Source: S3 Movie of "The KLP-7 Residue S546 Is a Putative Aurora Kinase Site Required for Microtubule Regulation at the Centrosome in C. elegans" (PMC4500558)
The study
The authors examine KLP-7, a kinesin-13 microtubule-depolymerizing protein, in C. elegans embryos. They compare wild type with a klp-7 deletion mutant and with mutants carrying altered KLP-7 transgenes, in meiosis and in the first mitotic division, and test whether Aurora kinases regulate the protein.

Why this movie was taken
It is the wild-type reference for filming the first mitosis, to be compared with the klp-7 mutant and the transgene-carrying mutant. A one-cell embryo expresses GFP::γ-tubulin (used to track the centrosomes) and GFP::histone (chromosomes). Both markers are GFP, so they appear together in one greyscale channel and are told apart by position and shape. Single panel, spinning-disk confocal. The printed clock runs from -01:15 to 01:10, read as min:sec, about 5 s between frames (30 frames). The event used as time zero is not stated for this movie. No scale bar is given.

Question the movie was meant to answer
How do the centrosomes and chromosomes move over time during the first mitosis of a wild-type embryo?

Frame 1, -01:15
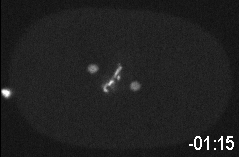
The one-cell C. elegans embryo is assembling its first mitotic spindle. Two centrosomes, marked by the γ-tubulin that nucleates their microtubules, form the poles, and the histone-marked chromosomes lie between them. The microtubules themselves are unlabelled, so spindle forces must be read from how the poles and chromosomes move. In this species, kinetochores are spread along the length of each chromosome, and microtubules attached to them draw the chromosomes into a plate. In other work, cortical dynein pulls on astral microtubules, most strongly at the posterior, while the central spindle resists pole separation. KLP-7 removes tubulin from microtubule ends, so losing it could alter both kinetochore attachments and this force balance. This wild-type embryo provides the reference for pole and chromosome movements.

The cell is now in late prometaphase. Most chromosomes have gathered midway between the poles, roughly perpendicular to the spindle axis, but the plate is still ragged, with a hooked end and a small mass just off it on one side, so alignment is incomplete. The spindle sits near the cell's centre, tilted from its long axis. The compact histone-bright body at one end of the embryo is probably a polar body, which would make that end anterior.

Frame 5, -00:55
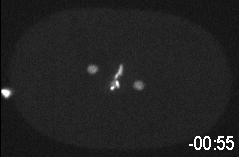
The embryo is still congressing its chromosomes, and the plate is tightening while its anterior-lagging end catches up. The small off-plate mass joins the main line within about 10 s. The chromosomes at the hooked end, which had trailed toward the anterior pole, are drawn back toward the spindle midplane, so the plate shortens and lies more squarely across the pole-to-pole axis. This is probably kinetochore microtubules on opposite sides gaining and correcting attachments until the pulls balance. That end is still a loose cluster, so full metaphase has not been reached; chromosomes shifting through the optical section could also change its outline.

The spindle lengthens by roughly 7%, almost entirely because the presumed posterior centrosome moves steadily outward while the anterior one holds its place. This one-sided movement fits stronger posterior cortical pulling, though a spindle rotating into the focal plane could add some apparent length. Sister chromatids have not separated, so this is not anaphase elongation.

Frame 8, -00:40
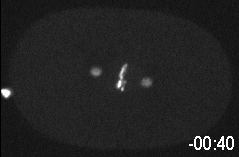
The embryo is turning its spindle toward the long axis and moving it posteriorly while chromosomes are still aligning. Spindle tilt falls from about 19° to 12°, mostly in the first 5 s. Both centrosomes now move toward the presumed posterior, the posterior one about twice as far, so the pole-to-pole distance grows by roughly 5%. The anterior pole, which earlier held its place, is now carried along. This fits net posterior pulling on astral microtubules, probably by cortical dynein, although the spindle midpoint has only moved from slightly anterior to about the cell's centre, so centring forces could contribute.

The chromosomes travel with the spindle and stay near its midplane. The tail that hooked toward the anterior pole swings into line, while a fainter mass now sits slightly to the posterior side. Kinetochore pulls are probably still balancing, though chromosomes shifting in depth could contribute. The embryo is close to metaphase, with no sister separation visible.

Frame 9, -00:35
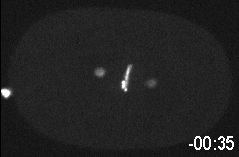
The embryo is now carrying its spindle toward the presumed posterior almost as a unit. Both centrosomes and the chromosomes shift the same way by roughly 2% of the embryo's length in 5 s, while the polar body stays put, so the whole embryo has not drifted. Pole-to-pole distance grows by only about 2%, and the tilt holds near 12°, so rotation has paused. The spindle midpoint now lies slightly posterior to the cell's centre, making centring alone a weaker explanation and strengthening the case for net posterior pulling, probably by cortical dynein. The posterior centrosome's dimmer γ-tubulin probably means it is leaving the focal plane, not losing protein.

The chromosomes form a straighter plate, nearly perpendicular to the spindle axis. The faint posterior-side mass is no longer distinct, but a bright cluster remains just anterior to the line at one end. Balanced kinetochore pulls probably keep the plate centred as the spindle moves. The sisters remain together, so this is near-metaphase displacement, not anaphase.

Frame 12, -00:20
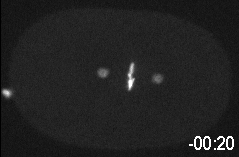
The embryo resumes turning its spindle toward the long axis and carries it further posterior, keeping the chromosomes between the poles. Tilt halves from about 12° to 6°, nearly all in the first 5 s, so the earlier pause was brief. The posterior centrosome moves about twice as far as the anterior one, lengthening the spindle by roughly 4%; both poles then nearly stop in the last 5 s. The spindle midpoint is now about 4-5% of embryo length posterior to the cell's centre, which further favours net posterior pulling over centring, probably by cortical dynein. The posterior centrosome's γ-tubulin signal dims, then recovers within 10 s, supporting a focus change rather than protein loss.

The anterior cluster joins the plate, which turns with the spindle and stays at its midplane, as balanced kinetochore pulls would predict. A short spur now projects posteriorly, perhaps a chromosome end still shifting or entering focus. The embryo is essentially at metaphase, and no sister separation is visible.

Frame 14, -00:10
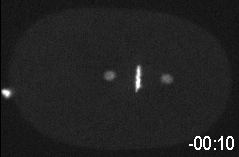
The embryo has reached full metaphase, with its spindle still moving toward the posterior. The posterior spur folds into the line within 5 s, and by the end the chromosomes form one straight, compact plate almost exactly midway between the poles. Kinetochore pulls on the two sides are probably now balanced along the whole plate, although the spur may partly have left the optical section. There is still no gap between sisters, so cohesion appears intact.

The spindle barely moves for the first 5 s, then both centrosomes and the plate shift posteriorly by about 2.5-3.5% of embryo length, the posterior pole slightly farther. Tilt falls from about 6° to 3° in that same step, so one set of cortical pulls, probably by dynein, may both shift and turn the spindle. Its midpoint is now about 8% of embryo length posterior to centre, which centring forces cannot easily explain. The spindle lengthens by only about 4%, so pole separation remains restrained, plausibly by still-joined sisters and their kinetochore microtubules.

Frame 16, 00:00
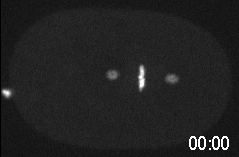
The embryo holds its chromosomes at metaphase while the spindle keeps moving posteriorly and starts to swing sideways. The posterior centrosome moves about 2% of embryo length to one side, then returns almost fully within the next 5 s. The plate follows with a smaller shift and the anterior centrosome barely moves, so the spindle pivots near its anterior end. This may be the start of the transverse rocking known in wild-type embryos, probably driven by alternating cortical dynein pulls that are stronger at the posterior; one swing cannot establish an oscillation. The tilt, briefly near zero, is back at 3-4°.

Both poles also advance posteriorly, the posterior one nearly twice as far, mostly in the first 5 s. The spindle lengthens by about 4% and its midpoint reaches about 10% of embryo length past centre.

The plate stays midway between the poles, suggesting balanced kinetochore pulls. It looks slightly thicker, perhaps from early sister stretching or a small tilt in depth, but no gap separates the sisters, so anaphase is not yet visible.

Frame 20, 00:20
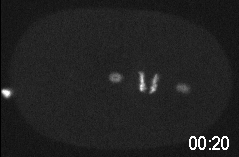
The embryo has entered anaphase: it splits its sister chromatids and begins elongating the spindle. A seam appears along part of the plate by 00:05, opens into a gap by 00:10, and runs its full length by 00:15, so separase has probably cut cohesin just before or around time zero. The sets form a V, possibly because one end releases later or the swinging spindle skews them.

Chromatid separation reaches about 5.5% of embryo length, while the poles move apart by about 4% (a 15% longer spindle). Spindle elongation (anaphase B) therefore carries most of the separation. The anterior set also ends roughly 0.5% of embryo length nearer its pole than at 00:05, while the posterior set keeps its distance, so a little kinetochore-fibre shortening probably adds to it. Other work found such a small early poleward movement in zygotes, stronger for the anterior set, and identified KLP-7 as its main driver [PMC12621997]. The loss of sister linkage probably lets cortical pulling stretch the spindle.

The posterior centrosome swings about 3% of embryo length to one side by 00:10, then 7-8% back, while the anterior one moves much less transversely. This larger reversal strengthens the case for rocking. Posterior displacement pauses for the first 10 s, then resumes.

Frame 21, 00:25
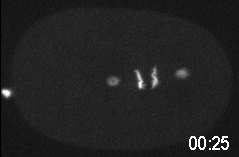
The embryo rocks its anaphase spindle back across the cell while the sister sets keep parting. In 5 s the posterior centrosome sweeps about 7% of embryo length to the opposite side and the anterior one moves about 1.5% the other way, swinging the axis through about 15°. This second large reversal makes rocking convincing; it is probably driven by cortical dynein pulling alternately on the two sides, more strongly at the posterior.

Net posterior movement stalls. The anterior pole moves slightly anteriorly, but the spindle lengthens by only 1-2%. The sister sets separate to about 7% of embryo length, more than pole separation alone explains, so slight kinetochore-fibre shortening probably contributes, now also on the posterior side, although out-of-plane tilt could mimic it.

The V still opens toward the same side despite the opposite swing, which favours late release or trailing chromatids at its narrow end. It also narrows from about 15° to 10°, so skew from the swing probably adds to it. The anterior set trails a small spur at the narrow end, and the posterior set kinks, perhaps from uneven pulling or drag.

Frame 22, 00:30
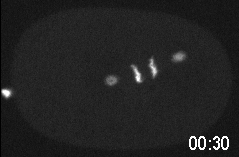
The embryo continues the same rocking stroke while its anaphase spindle lengthens. The posterior centrosome travels another 7-8% of embryo length sideways, making about 14% in 10 s, while the anterior one moves less than 1%. The axis swings a further 13°, to about 19° from the long axis. The spindle therefore pivots near its anterior pole, as expected if cortical dynein pulls harder on posterior asters. The spindle midpoint slips about 1% of embryo length anteriorly, partly because the posterior pole follows an arc.

The poles separate by about 3% of spindle length and the sister sets reach nearly 8% of embryo length apart. Each set keeps nearly the same distance from its pole in this step, so anaphase B accounts for it; the small approach to the poles made earlier is retained but hardly extended.

Both sets turn with the spindle, the posterior one fully and the anterior one less, showing that they remain mechanically coupled to it. The V nearly closes to about 4-5°, so its opening depends partly on which way the spindle swings, and late release alone does not explain it. The anterior set's trailing spur has largely folded in, consistent with late chromatid arms being drawn poleward.

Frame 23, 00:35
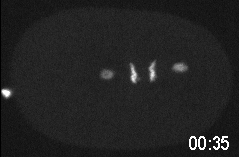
The embryo reverses its spindle rocking while anaphase elongation continues. The posterior centrosome swings back by about 5% of embryo length and the anterior one moves almost 3% the opposite way, cutting the tilt from about 19° to 5°. The anterior pole now takes a clearer part, so the pivot lies farther inside the spindle than in the previous stroke. Cortical dynein on both halves probably contributes, although a stiff spindle could lever the anterior pole passively.

The anterior pole also moves about 2% of embryo length anteriorly while the posterior one advances little, so the spindle lengthens by 2-3% without net posterior movement. Sister separation reaches about 8.5% of embryo length with pole-to-set distances nearly unchanged, again supporting anaphase B.

The V reopens slightly, to about 7°, as the swing reverses, always toward the same side. A fixed difference between its ends and swing-induced skew therefore probably both contribute. The spur on the anterior set was not fully folded in: a faint lobe remains on its inner face near the V's narrow end, possibly a trailing chromatid arm.

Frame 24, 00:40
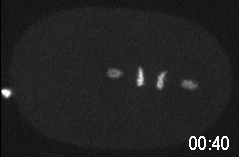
The embryo carries its anaphase spindle through the long axis to the other side and resumes moving it posteriorly. The posterior centrosome swings about 8% of embryo length sideways, about 12% since the reversal began, while the anterior one moves less than 1% transversely. The tilt goes from about 5° on one side to 8-9° on the other. The pivot is thus back near the anterior pole, so the larger anterior movement in the previous step was transient. Alternating dynein pulls, stronger on posterior asters, remain the likely cause.

Both poles also advance posteriorly by about 3-4% of embryo length, putting the midpoint about 14% past centre and ending the recent stall.

The spindle lengthens by 3-4% and sister separation reaches about 9% of embryo length, with pole-to-set distances nearly unchanged, so anaphase B still dominates. Both sets turn with the spindle, showing firm coupling, but the anterior set turns less, so the V widens again to about 11°, as skew from the swing would predict. The lobe on the anterior set is now a short spur toward its sister, probably a trailing chromatid arm.

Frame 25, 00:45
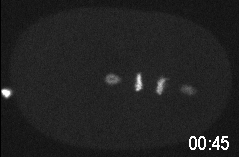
The embryo now shifts its whole anaphase spindle sideways instead of pivoting it. The posterior centrosome continues in its last direction but slows, moving about 2.5% of embryo length, and the anterior one moves the same distance the same way. Tilt therefore stays at 8-9°, while the polar body and cell outline stay put. Cortical dynein on that side is probably pulling on both asters; a stiff spindle dragged from its posterior end should have rotated more.

Posterior displacement pauses, with both poles slipping slightly anteriorly. The spindle lengthens by only about 1%, while sister separation reaches about 10% of embryo length. The posterior set may be slightly closer to its pole, but the change is near measurement error.

The anterior set's spur has folded in, supporting a trailing chromatid arm, though it could have left focus. The posterior set's wide end now bends poleward into a faint tip, perhaps uneven kinetochore pulling. The posterior centrosome's dimmer γ-tubulin probably reflects focus, as before.

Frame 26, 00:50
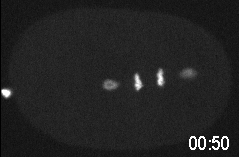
The embryo reverses its spindle rocking again, so the whole-spindle sideways shift in the previous step was brief. In 5 s the posterior centrosome sweeps about 7.5% of embryo length back across the long axis while the anterior one moves about 2.5% the opposite way, taking the tilt from about 8° on one side to 8° on the other. The spindle pivots roughly a quarter of its length from the anterior pole, fitting stronger dynein pulling on posterior asters. Turnarounds at 00:10, 00:20, 00:30 and 00:45 make each stroke 10-15 s and a full cycle about 20-25 s, near the roughly 18 s implied by the frequency measured in other zygotes [PMC13712525].

Net posterior movement stays stalled. The spindle lengthens by about 3%, mostly as the anterior pole moves anteriorly, and sister separation edges past 10% of embryo length. The sets get no closer to their poles, so the possible posterior shortening at 00:45 gains no support; anaphase B persists.

The V narrows again, as before on swings to this side, and the posterior set loses its bent tip, though the tip may have left focus. The anterior set's inner spur reappears. The anterior γ-tubulin has become a ring stretched along the spindle, probably as pericentriolar material expands and is pulled.

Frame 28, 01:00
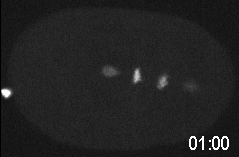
The embryo completes one rocking stroke and starts another, and both poles now swing strongly. The posterior centrosome drifts a further 1.5-2% of embryo length by 00:55, then sweeps about 7.5% back, while the anterior one moves about 6% the opposite way. Tilt goes from 11° on one side to 10-11° on the other, so the pivot shifts close to the spindle's middle. Cortical dynein probably now pulls strongly on anterior astral microtubules too, though rigid coupling to the posterior half could contribute. The turnaround at 00:55 comes about 10 s after the last, keeping the earlier rhythm.

The spindle lengthens by about 5% and sister separation reaches about 12% of embryo length, mostly after 00:55. Pole-to-set distances are nearly unchanged, so anaphase B persists. The γ-tubulin at both poles fades, most at the posterior, and the posterior chromatids blur, probably as the spindle tips out of focus; protein loss or decondensation cannot be inferred.

The cortex beside the spindle's middle has moved inward by a pixel-scale amount, about 1% of cell width on each side, while the posterior end bulges slightly outward. This may be the first flattening before a furrow; no clear notch is visible yet.

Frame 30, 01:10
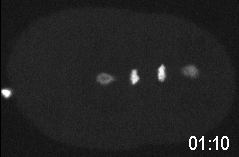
The embryo begins to furrow while anaphase B and rocking continue. The outline beside the spindle's middle sinks in on both sides, leaving shallow notches about 1.5% and 2.5% of cell width deep by 01:10, while both ends of the cell stay bulged outward by about 1% of its length. This fits an equatorial contractile ring starting to tighten over the midzone, which is already posterior of centre.

The spindle first lingers near its turnaround until 01:05, then within 5 s the posterior centrosome moves about 6% of embryo length sideways and the anterior one about 5% the opposite way, taking the tilt from 11° on one side to 5° on the other. This second near-central pivot supports dynein pulling on anterior asters too, though passive levering remains possible.

The spindle lengthens by about 4%, mostly because the anterior pole moves anteriorly. Sister separation reaches about 12-12.5% of embryo length, and the anterior set ends nearly 1% of embryo length farther from its pole, so the poles now outrun the chromosomes.

The posterior γ-tubulin and chromatids fade further, then sharpen together, confirming a focus change rather than protein loss. The sets are now compact and nearly parallel. The anterior γ-tubulin ring is longer and its centre darker, perhaps as pericentriolar material expands or stretches.

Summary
The embryo aligns its chromosomes by balancing kinetochore pulls within a spindle that cortical forces, probably dynein on astral microtubules, also move. Late-prometaphase chromosomes are ragged at -01:15 and straighten into a full metaphase plate by -00:10. Meanwhile the spindle lengthens and turns toward the long axis, its midpoint shifting from about 3% of embryo length anterior of centre to about 10% posterior by 00:00.

A seam between sisters at 00:05 becomes a full gap by 00:15, as expected once separase cuts cohesin. Anaphase B does most of the work, carrying the sets to about 12% of embryo length apart by 01:10. The sets also draw slightly nearer their poles until about 00:30 (under 1% of embryo length), then fall back, the anterior set more. Spindle length rises from about 20% to 38-39% of embryo length over the movie.

Rocking begins around 00:00, is unmistakable by 00:25, and turns around every 10-15 s. Posterior displacement peaks near 14% at 00:40 and ends near 12%. A shallow furrow starts over the spindle midzone between 01:00 and 01:10. Chromosome decondensation is not seen.

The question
The movie answers this clearly for one embryo in one plane, from late prometaphase through anaphase. Centrosomes separate gradually before anaphase, by about 30% from -01:15 to 00:00, and continue afterward. The posterior pole moves farther until 00:40 and makes most of the large early swings (00:20–00:40); the anterior pole joins strongly by 01:00. Chromosomes congress (-01:15 to -00:10), remain between the poles, then part together with spindle elongation (00:05–01:10).

Pronuclear events and telophase are absent. Depth movement makes distances approximate. The movie supplies a reference but cannot show what KLP-7 contributes; that needs the mutant movies and more embryos.

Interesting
1. The chromosome sets move in two phases relative to their poles: slightly poleward to 00:30, then away, the anterior set by about 1.4% of embryo length by 01:10. Tracking in other zygotes found the same pattern, with KLP-7 the main driver of the poleward phase and spindle tension opposing it [PMC12621997]. Moderately sure, from one embryo in one plane. The same distances in 3D in klp-7 embryos would test it. Late elongation comes mainly from the anterior pole (2-4% of embryo length after 00:40-00:50, against about 1% or less posteriorly), though this depends on the starting frame.

2. Sister sets part as a V that always opens toward the same side but narrows from about 15° to 4-5° and widens again with the swings (00:20–01:00). One end may lose cohesion later or trail, while rocking skews the sets. Moderately sure, since only one plane is seen. Fast 3D imaging with kinetochore and cohesin markers would test it.

3. Centrosomal γ-tubulin changes from nearly round (-01:15) to elongated along the spindle axis (00:40). The anterior focus loses its bright centre gradually, is ring-like from about 00:45, and has a chromosome-facing point by 01:10. Other work found that pericentriolar material weakens at anaphase onset, which would let microtubule pulling deform it, while γ-tubulin peaks only about 75-100 s later [PMC7147112]. Shape change: fairly sure; cause: a guess, with focus contributing. SPD-5 and centriole markers, with reduced cortical pulling, would test it.

